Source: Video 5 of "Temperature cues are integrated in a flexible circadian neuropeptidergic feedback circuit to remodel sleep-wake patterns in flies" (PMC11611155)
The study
The authors combine an electron-microscopy connectome, genetics, sleep recording and calcium imaging in adult Drosophila to study how circadian clock neurons handle temperature information and affect sleep. Three clock groups matter here: LPNs (lateral posterior neurons), LNds (lateral dorsal neurons) and sLNvs (ventral lateral neurons).

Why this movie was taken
It tests functional connection from LPNs to other clock neurons. Live flies, two-photon imaging through a head window. The lower panels show GCaMP7s (calcium sensor) driven by DvPdf-LexA, apparently pseudocoloured by intensity (no colour scale given). Left: control, Uas-CsChrimson without the LPN driver. Right: LPN>Uas-CsChrimson, so red light (630 nm LED) can activate LPNs. The caption says the dotted line marks LNd terminals; two areas are outlined per panel and are not labelled separately. The top drawing is a still anatomical reference, LNd red and sLNv yellow; its dashed box is probably the imaged region. Imaging about 0.9 Hz (1.1 s intervals); no clock, scale bar or stated light-on time. Playback controls at bottom left in the last frame are not data.

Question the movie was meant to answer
Does calcium in LNd or sLNv fibres change when LPNs are stimulated, compared with the control?

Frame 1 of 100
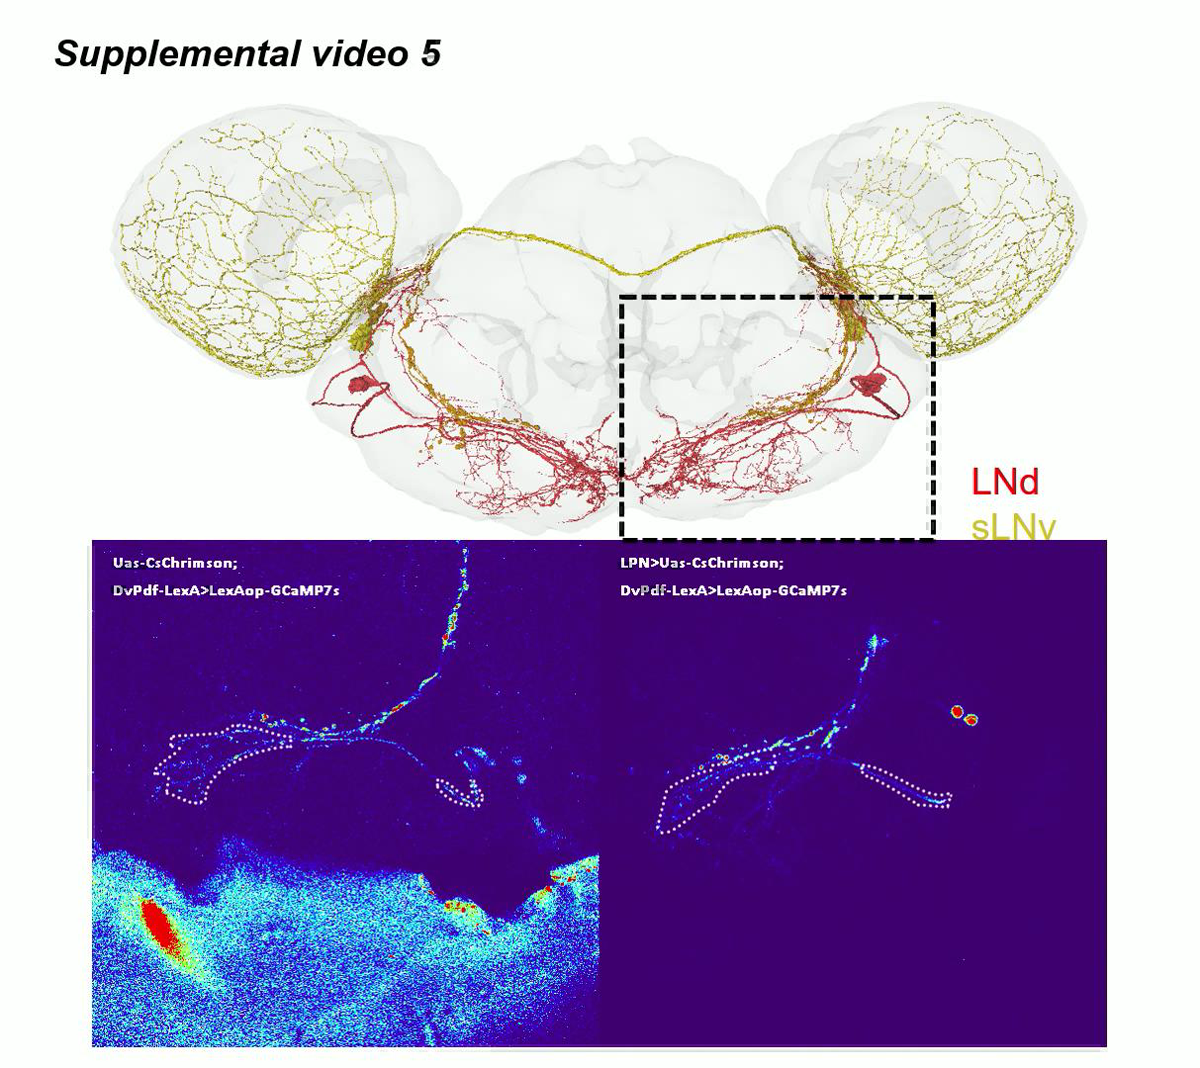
The fly's clock neurons form a network in which each group's firing and peptide release help set when the animal is active or asleep. In other work, sLNvs promote morning activity, partly through the neuropeptide PDF, while LNds help drive evening activity. LPNs are implicated in temperature responses and sleep, so a route from LPNs to these cells could carry temperature information into the activity rhythm. Here red light should open the cation channel CsChrimson and depolarise LPNs in the LPN>CsChrimson fly but not in the driverless control. GCaMP7s then reports calcium in the DvPdf neurons: a rise would suggest excitation, a fall inhibition, and neither alone would prove a direct synapse.

For now the fibres look quiet, although the light state is not given. In both flies GCaMP7s is dim in the outlined LNd terminals and brighter in beads along the arching bundle, probably varicosities where sensor and resting calcium concentrate, including sLNv fibres. The two intense round spots beside the LPN>CsChrimson arbor could be cell bodies, but no neurite visibly joins them. The broad glow below the control's fibres is probably tissue autofluorescence, not neuronal calcium. Different flies and sensor levels mean each fly must be judged against its own baseline.

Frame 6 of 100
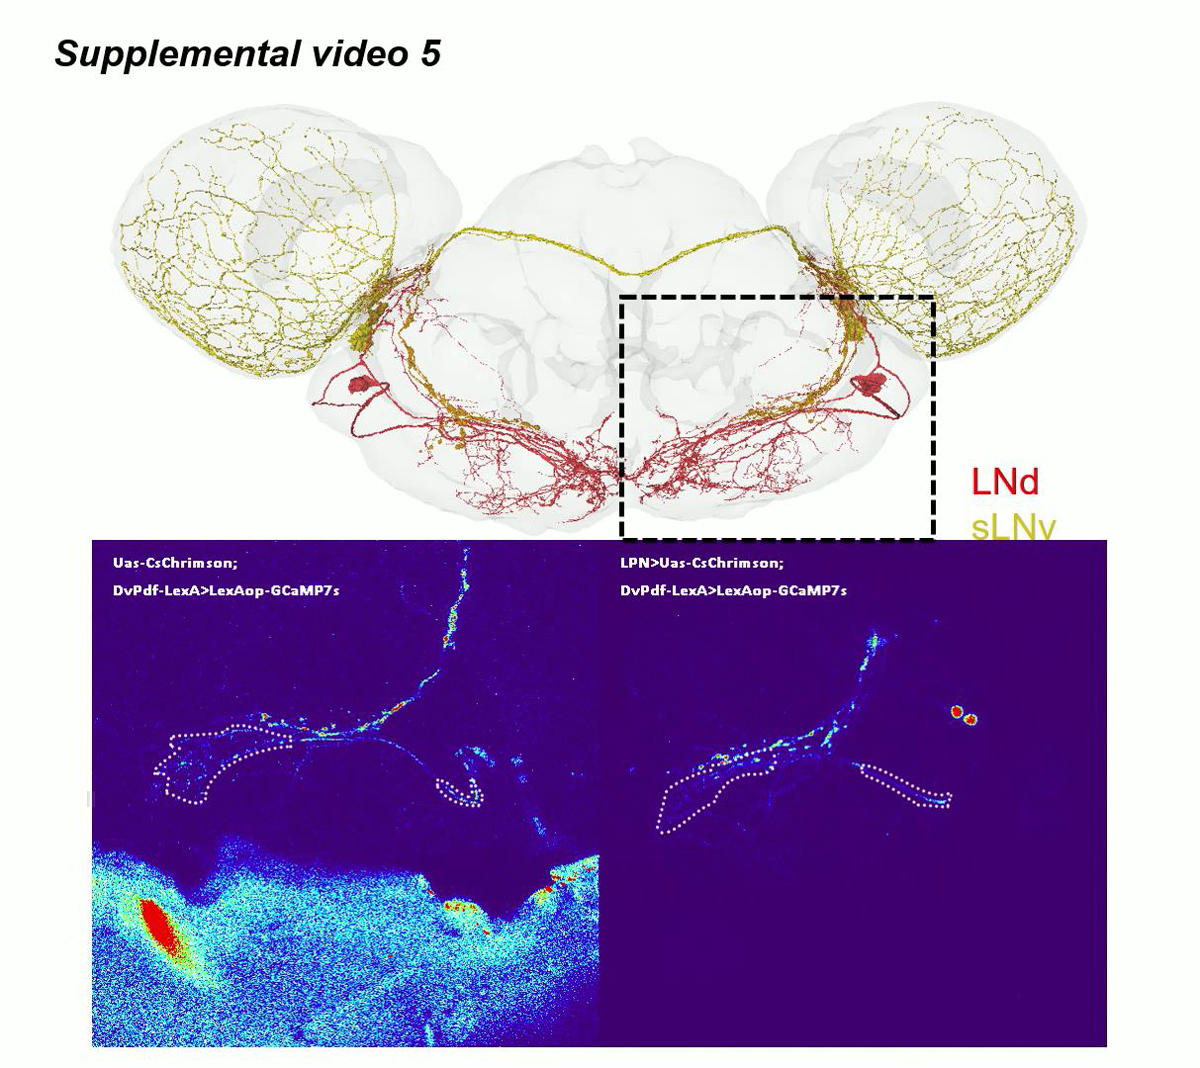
The clock fibres stay at a resting calcium level in both flies. Each scan is held for about five movie frames, so this is only the second measurement, about 1.1 s after the first if no scans were skipped. In the control and the LPN>CsChrimson fly alike, GCaMP7s stays weak in the outlined LNd terminals and stronger in the same beads along the arching bundle. The LPN>CsChrimson fly's medial LNd arbor is about a quarter dimmer than in the first scan while its bundle is unchanged, which shows how much these dim terminals vary without any sign of a response.

A strong, sustained excitation should show in GCaMP7s within about a second. The calm therefore suggests either that LPNs are not yet being driven, or that their effect is weak or slow. In other work, LPNs contain the neuropeptide allatostatin A and make glutamatergic synapses that excite sleep-promoting neurons [PMC6363385], and peptide effects can take many seconds to build.

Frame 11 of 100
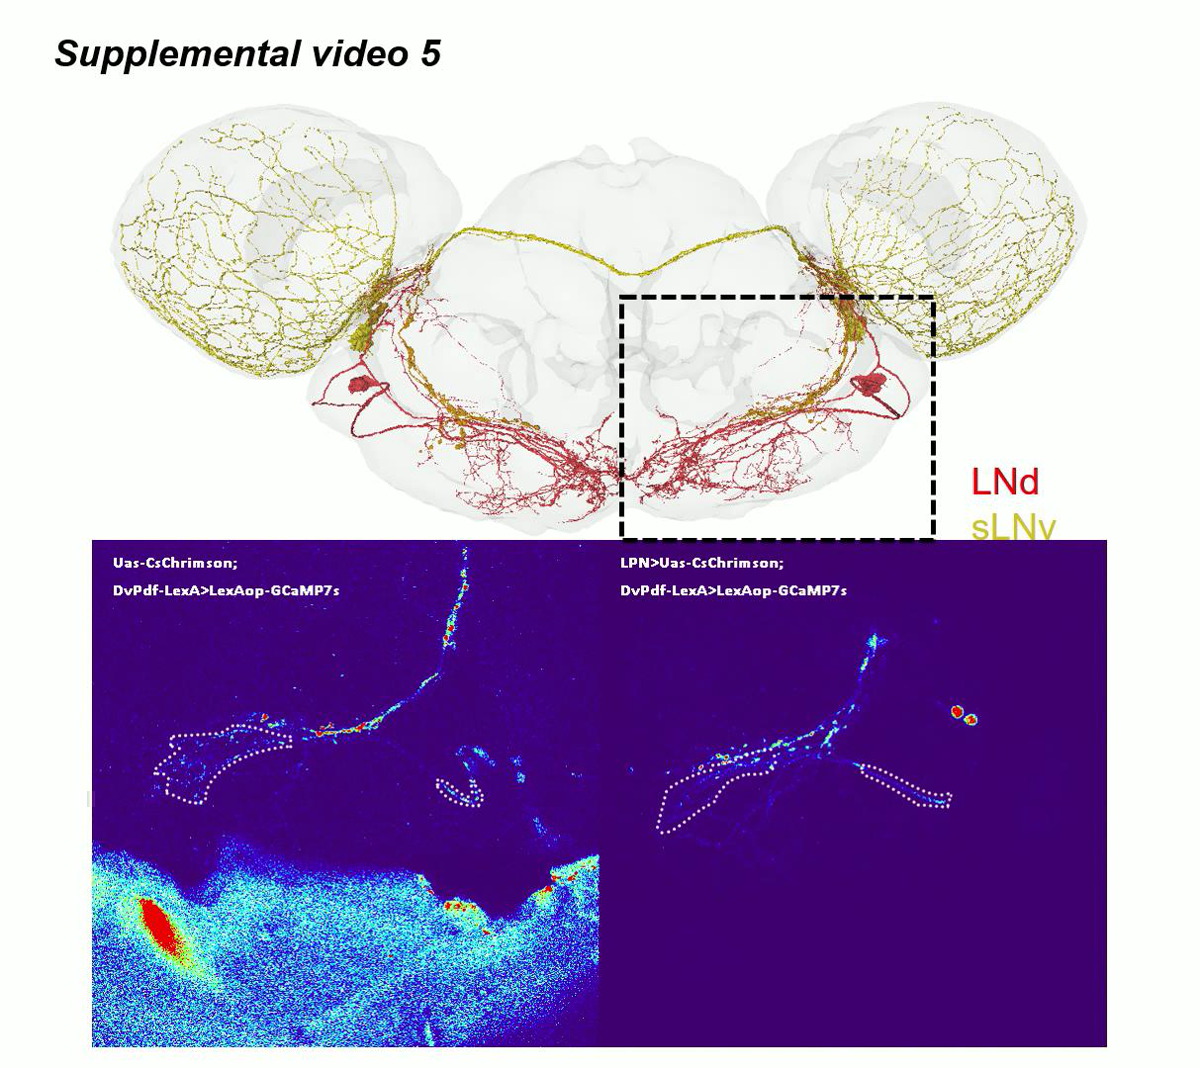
The control fly's fibres change more than those of the LPN>CsChrimson fly in this one new scan, so nothing here points to an effect of LPNs. In the control, GCaMP7s brightens in beads along the lower arch of the bundle, probably sLNv varicosities. The thin neurite running from the bundle toward the lateral outlined LNd area fades almost to background, and the bundle's upper arch dims too. With no LPN driver, this fly should have no light-driven LPN firing.

Spontaneous activity could raise calcium in one fibre set as it falls in another. However, a slight depth shift of the living brain is at least as likely, since it would bring some fibres into the optical plane and take others out, and the tissue below also changes its outline slightly.

In the LPN>CsChrimson fly, the LNd terminals and the bundle beads hold close to their level in the previous scan. A convincing LPN effect will have to exceed the control's drift and persist.

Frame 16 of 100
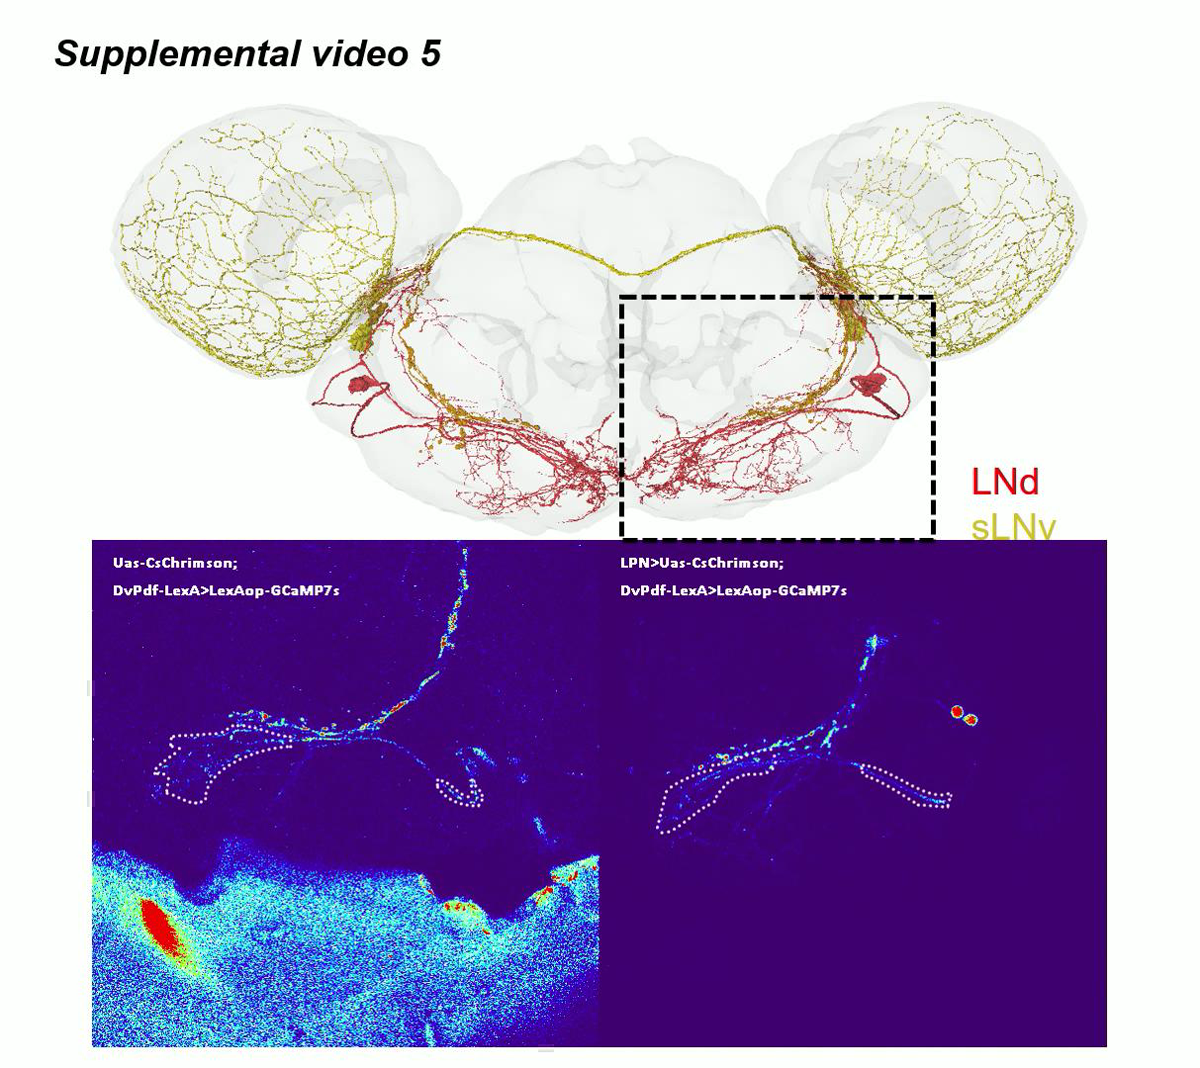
The control fly's earlier change reverses within a single scan, which favours brain movement over a lasting calcium response. The thin neurite running toward the lateral LNd area is visible again almost to the outline, and a fine strand reappears beside the main bundle. At the same time, the strong beads on the lower arch weaken somewhat and the farthest lateral patches fade. Whole stretches of neurite returning as neighbouring fibres dim is what a depth shift through a tangled arbor would produce. Opposite calcium changes in LNd and sLNv fibres remain possible, but this fly has no LPN driver to cause them.

In the LPN>CsChrimson fly, GCaMP7s still shows the same bundle beads and faint LNd terminals, with differences no larger than the scan-to-scan scatter. No LPN-driven excitation or inhibition is evident yet. Because the light state is unknown, this may still be baseline, or the LPN effect may be slow or too small to see in such dim terminals.

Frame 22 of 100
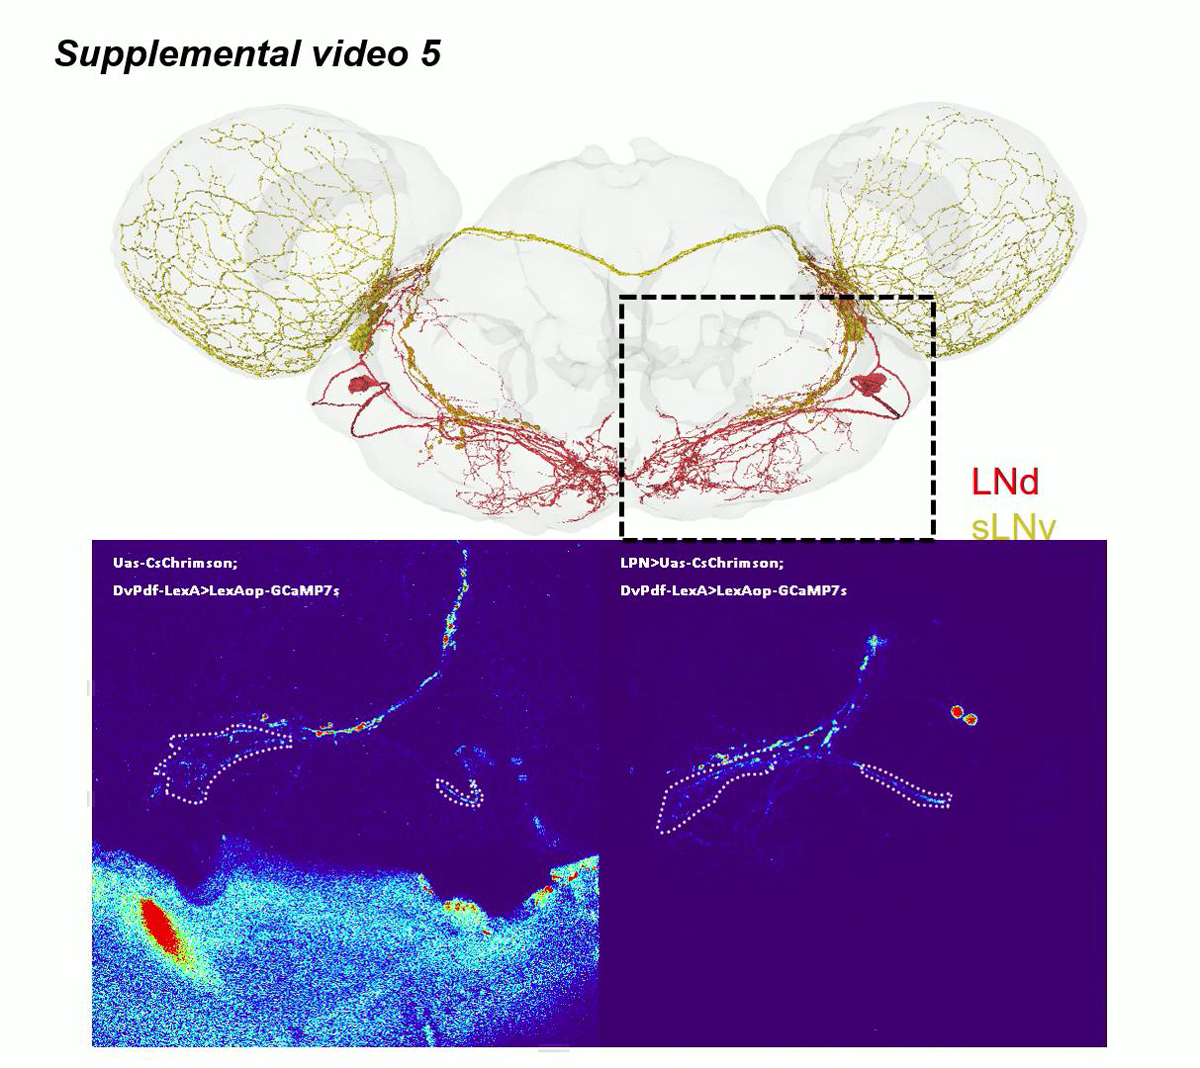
The control fly's fibres swing back to the pattern seen two notes ago, which strengthens the case for brain movement rather than signalling among clock neurons. Beads on the lower arch, probably sLNv varicosities, stand out again as the upper arch dims. The thin neurite toward the lateral outlined LNd area fades nearly to background, and so does the fine strand beside the bundle. The tissue below changes its outline along with them, and calcium in clock neurons would not reshape that tissue. In a live fly, muscle contractions or haemolymph pumping probably move the brain between slightly different depths. Some real calcium change could still be hidden within this movement.

In the LPN>CsChrimson fly, GCaMP7s holds steady in the medial LNd outline and along the bundle; the lateral neurite is a little brighter, in step with its ordinary scatter. Five scans, about 5 s if none was skipped, now give a stable baseline if the light is still off. If it is already on, any LPN effect so far is too weak or slow to see.

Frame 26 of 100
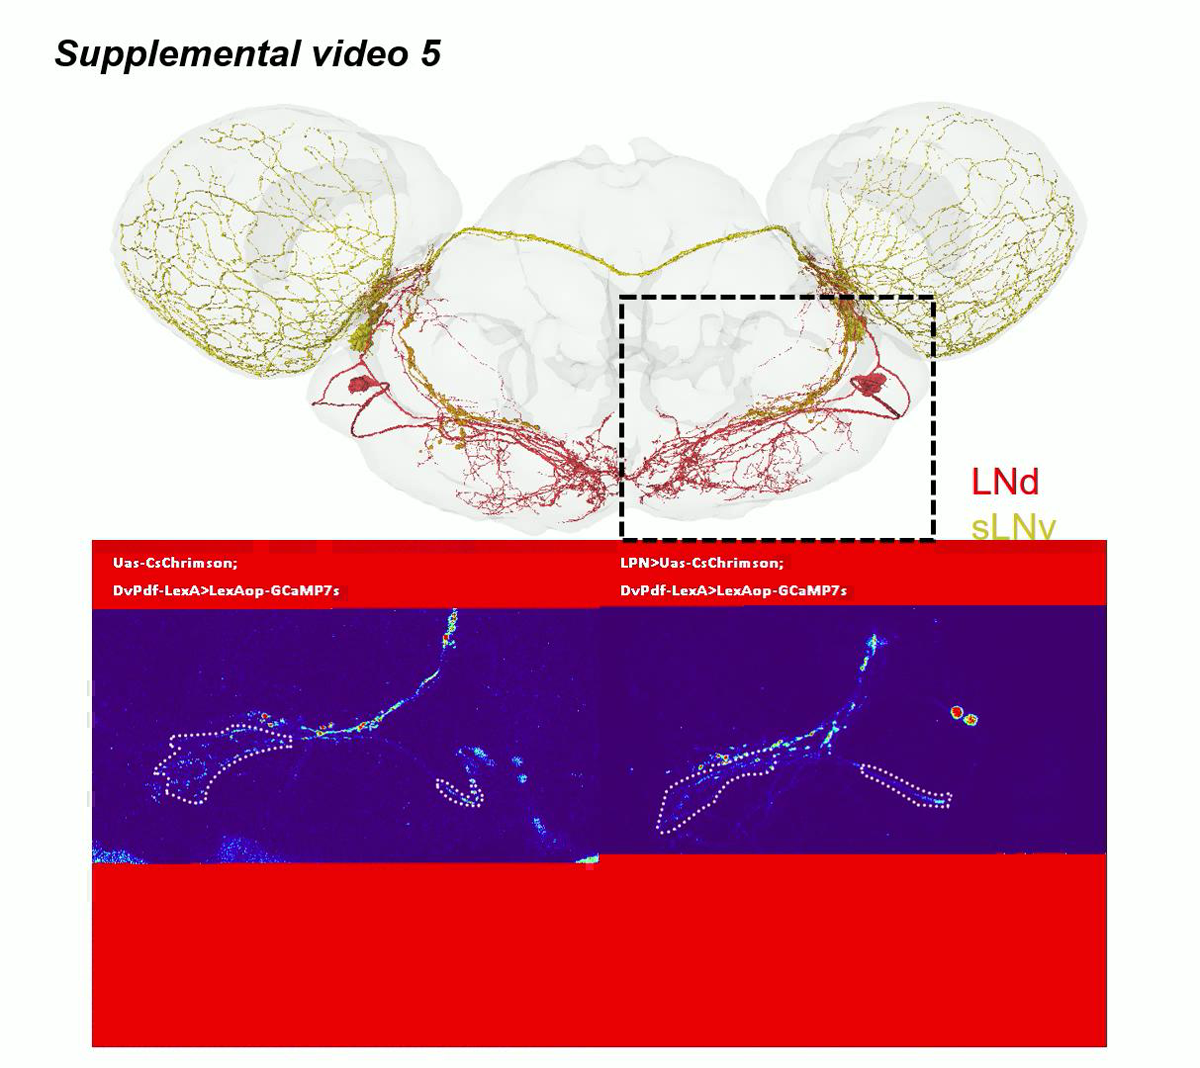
The red light has very probably come on for this scan, so LPNs in the LPN>CsChrimson fly should now be depolarising. Saturated bands, most likely LED light reaching the detector, appear in both flies and carry no calcium information. A dark gap in every band pattern leaves the LNd outlines and most of the bundle readable, so the LPNs are probably driven by pulses rather than steady light. The earlier band-free scans were therefore probably baseline, and their calm says nothing about how strong LPN output is.

Within the first scan of light, probably about a second or less, the LPN>CsChrimson fly's outlined LNd terminals stay within their earlier range and the bundle is unchanged, so a large, fast excitation is not evident. The strand joining the lateral LNd neurite to the bundle is about 40% dimmer than before, which may be the first hint of inhibition, but one thin strand in one scan is weak evidence.

In the control, the thin neurite toward the lateral LNd area is still faded, only slightly clearer than in the last scan, and the upper arch begins to brighten. This fits continued brain movement rather than a light response.

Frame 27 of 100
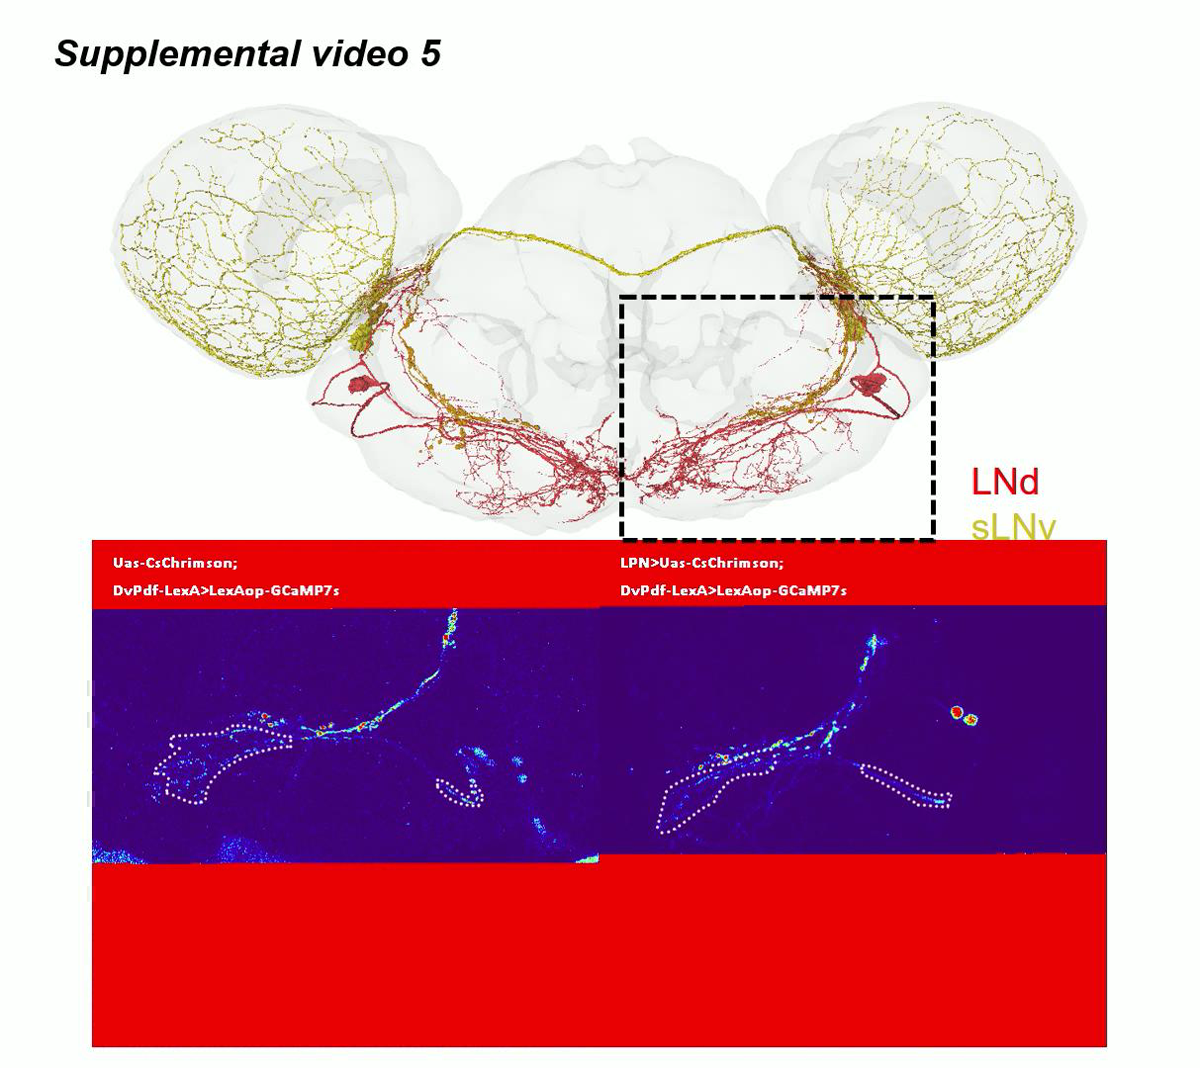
The clock fibres are not measured anew here: the movie is still holding the first scan taken with the red light on. GCaMP7s therefore shows the same LNd terminals and bundle beads in both flies down to the background speckle, and this calm says nothing for or against an LPN effect. Whether driven LPNs change LNd or sLNv calcium has to be judged from the next scan.

